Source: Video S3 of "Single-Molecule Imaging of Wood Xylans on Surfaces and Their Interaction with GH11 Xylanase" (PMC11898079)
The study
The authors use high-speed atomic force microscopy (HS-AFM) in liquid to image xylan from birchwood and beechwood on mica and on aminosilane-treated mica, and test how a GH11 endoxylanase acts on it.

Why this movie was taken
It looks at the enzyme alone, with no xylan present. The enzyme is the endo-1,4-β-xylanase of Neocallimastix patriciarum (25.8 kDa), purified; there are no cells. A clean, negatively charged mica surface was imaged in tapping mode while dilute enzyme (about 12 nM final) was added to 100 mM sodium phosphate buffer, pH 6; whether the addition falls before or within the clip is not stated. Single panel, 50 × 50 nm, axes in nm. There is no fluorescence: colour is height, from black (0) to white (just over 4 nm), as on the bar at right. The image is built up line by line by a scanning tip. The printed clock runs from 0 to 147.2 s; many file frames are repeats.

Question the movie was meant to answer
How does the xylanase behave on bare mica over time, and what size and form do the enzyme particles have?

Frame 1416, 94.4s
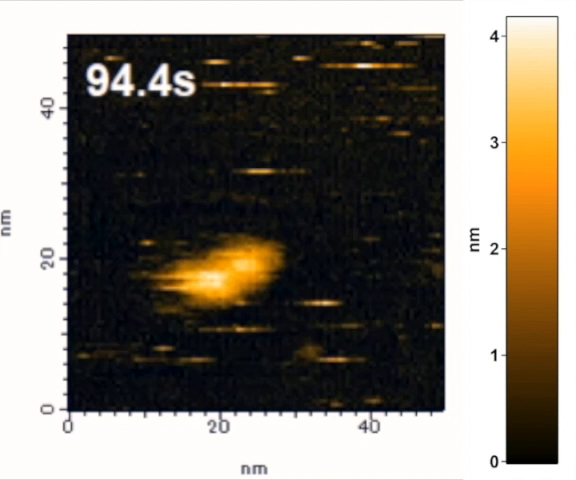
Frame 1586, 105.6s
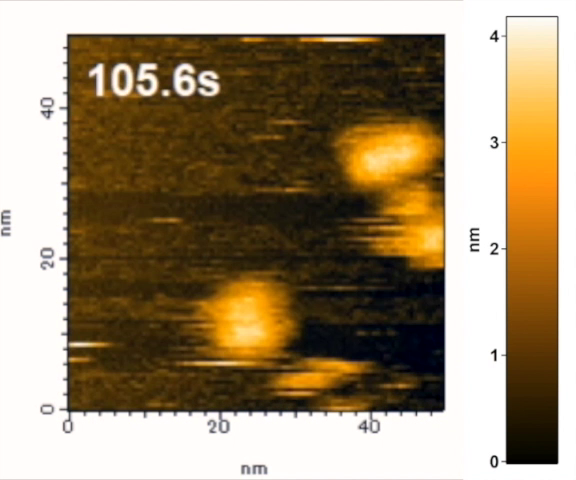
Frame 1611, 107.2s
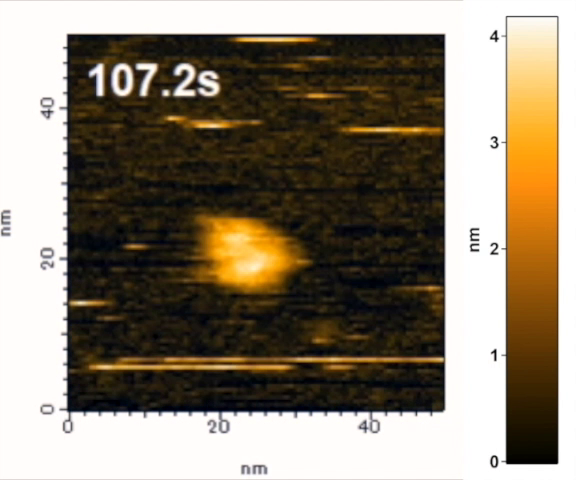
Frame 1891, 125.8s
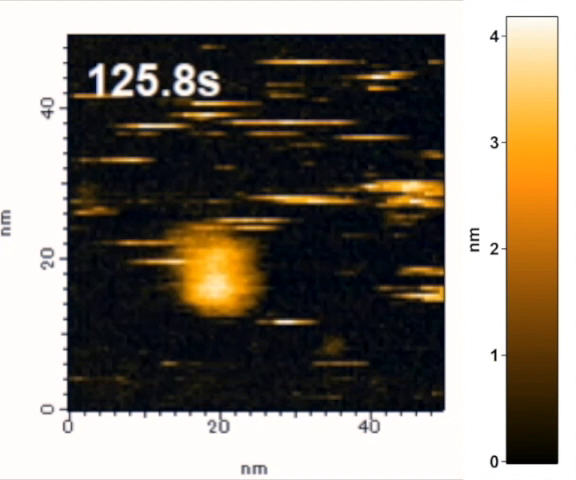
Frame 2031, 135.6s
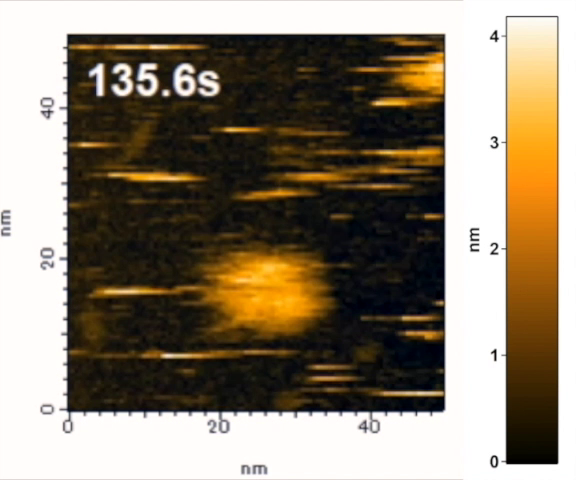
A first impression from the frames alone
The late cluster wanders almost only along the fast-scan axis. Read by eye from the contact sheets, the cluster's sideways offset from the spot ranges from about 7 to 16 nm (92.6, 101, 107.2, 113.6, 117.8, 122.2, 125.8 s). Its offset along the slow axis stays near 8-12 nm. The spot serves as reference, so shared field drift should cancel. Thermal sliding on uniform mica should be isotropic. A roughly one-dimensional wander could mean that the tip drags the cluster back and forth, that a mica step or lattice row guides it, or that one molecule is pinned while its partner swings. The notes call the motion undirected and do not test its anisotropy. Which cause applies is inference.

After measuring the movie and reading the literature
Enzyme cluster's sideways wander may be chance
For half a minute one small clump of enzyme on mica spread further along the microscope's scan direction than across it, but its individual moves showed no clear preferred direction, and undirected wandering could produce such a spread by chance.

Is the late xylanase cluster being moved along one line, by tip or mica, or just wandering? The deciding experiments, rotating the scan or lowering the force, are not available, so no cause can be shown. This concerns one cluster in one movie.

The raw reading is sound. Tracking against the faint spot reproduces all seven by-eye offsets. In 107 views between 92.6 and 125.8 s the cluster spreads 2.96 nm (SD) along the fast axis and 1.80 nm along the slow axis, a variance ratio of 2.7. Bright core, constant-area and compact-shape subsets give 2.2-3.9, so smear and lobes are not responsible. "Almost only along the fast axis" is too strong, however: Y ranges over 3.3-13.3 nm.

Short moves show no clear direction. The mean-square X/Y ratio is 1.14 at 0.27 s, 0.96 at 0.53 s and 1.09 at 1.07 s, and 16 of 38 moves above 1.5 nm lie near the fast axis where 12.7 are expected. A power simulation shows that a three-fold step bias would rarely look this even (4%), but a two-fold bias could (17%). Strong dragging is therefore unlikely; mild dragging is open. The elongation appears beyond about 2 s and rests on a few X plateaus. An isotropic walk gives such a ratio in 19% of simulations, a confined one in 8%.

Other windows disagree with one another. At 20-39.5 s a similar cluster has overall ratio 0.72, yet its short-lag ratios are 1.4-2.2 with intervals that include 1. At 62-83 s the variance ratio is 3.05 but the median deviations are 0.63 nm in X and 0.76 nm in Y. In movies with xylan, variance ratios are 1.0-1.2 (S5) and 1.35-1.83 (S4), with fast-axis medians larger in both. Neither reproduces the claimed wander, and neither is a clean control.

Several results count against pure chance. Y spread is lower than in simulations (P=0.01-0.036), and extending to 139 s raises the ratio to 4.3, with P about 0.003 for the 8.5 s ratio. That extension was chosen after seeing the data. A surface-fixed band remains possible, though clean mica in Fig. S1 is featureless.

The source paper reports rapid weak motion and transient dimers and trimers; I found no directional analysis in the text read, Figure 2 or the supplement. Lateral tip forces are known from other HS-AFM work. Verdict: a real elongated cloud, but no established directional motion.

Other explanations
1. Tip drag, mild (about 20%).
For: clusters are elongated along the fast axis (second moments 10.9 vs 6.5 nm2; larger on that axis in 88% of views); short-lag excess at 20-39.5 s; larger fast-axis medians in S4 and S5; lateral tip forces are known.
Against: a strong drag (3-fold or more in step variance) is unlikely given the one-frame ratio of 1.14; anisotropy in the claimed window grows with lag rather than starting at one frame; the 20-39.5 s cluster ends with more spread on the slow axis. Fast-axis location error would also give the S4/S5 excess.

2. Surface guide: mica step, lattice row or sticky band (about 15%).
For: Y returns to about 10.5 nm from the spot while X covers 16 nm by 139 s; Y spread is low against simulations; cluster Y follows spot Y with slope about 1.0-1.2 at lags 4-8, but r is only 0.33-0.38, and the X slope at lag 16 is also 1.02.
Against: no visible step in the movie; clean mica in Fig. S1a,b is featureless at 0.1 nm RMS, although it is not this field and cannot show lattice rows; many off-axis moves; principal axis within 4 degrees of the scan axis would be coincidence.

3. One molecule pinned while its partner swings (under 5%). Against: the bright core spreads like the whole, ratio 2.52, over an 11 nm X range in the window.

4. Smear or lobe exchange (under 5%): core, area and compact-shape filters leave 2.2-3.9.

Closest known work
Nearest opened: PMC11898079 (source). Same movie, with rapid weakly adsorbed motion and transient dimers/trimers; it does not measure axis-resolved motion. What is left as new is only the axis-resolved track, whose anisotropy is not established.
PMC7496922 (opened, passages): tip-induced unbinding of streptavidin-biotin in HS-AFM, perhaps through lateral forces, with fast-axis tails at high set-point ratio. Supports the possibility of tip effects; measures binding yield, not sliding direction.
PMC10077026 (opened, passages): line-by-line acquisition distorts moving molecules; no track anisotropy in the passages read.
PMC11476711 (abstract opening only, not opened): amyloid fibrils oriented by the mica lattice; relevant to the guided rival.

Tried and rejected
A greedy spot tracker lost the spot after 103 s and was replaced by a global path search. The first early-window run failed for 62-84 s and was rerun with its own seed. Data after about 139 s were dropped because the spot is lost. Two runs on S4/S5 failed on software or memory and were redone. Smear, lobe exchange and pinning were tested and rejected. The lab-frame versus surface-frame test was too weak to decide (r at most 0.38). Linking in S4/S5 uses a distance gate and blobs may include xylan, so these are rough controls. My first wording, that moves go equally in all directions and that the earlier clump shows no bias, was too strong and was narrowed after a check.

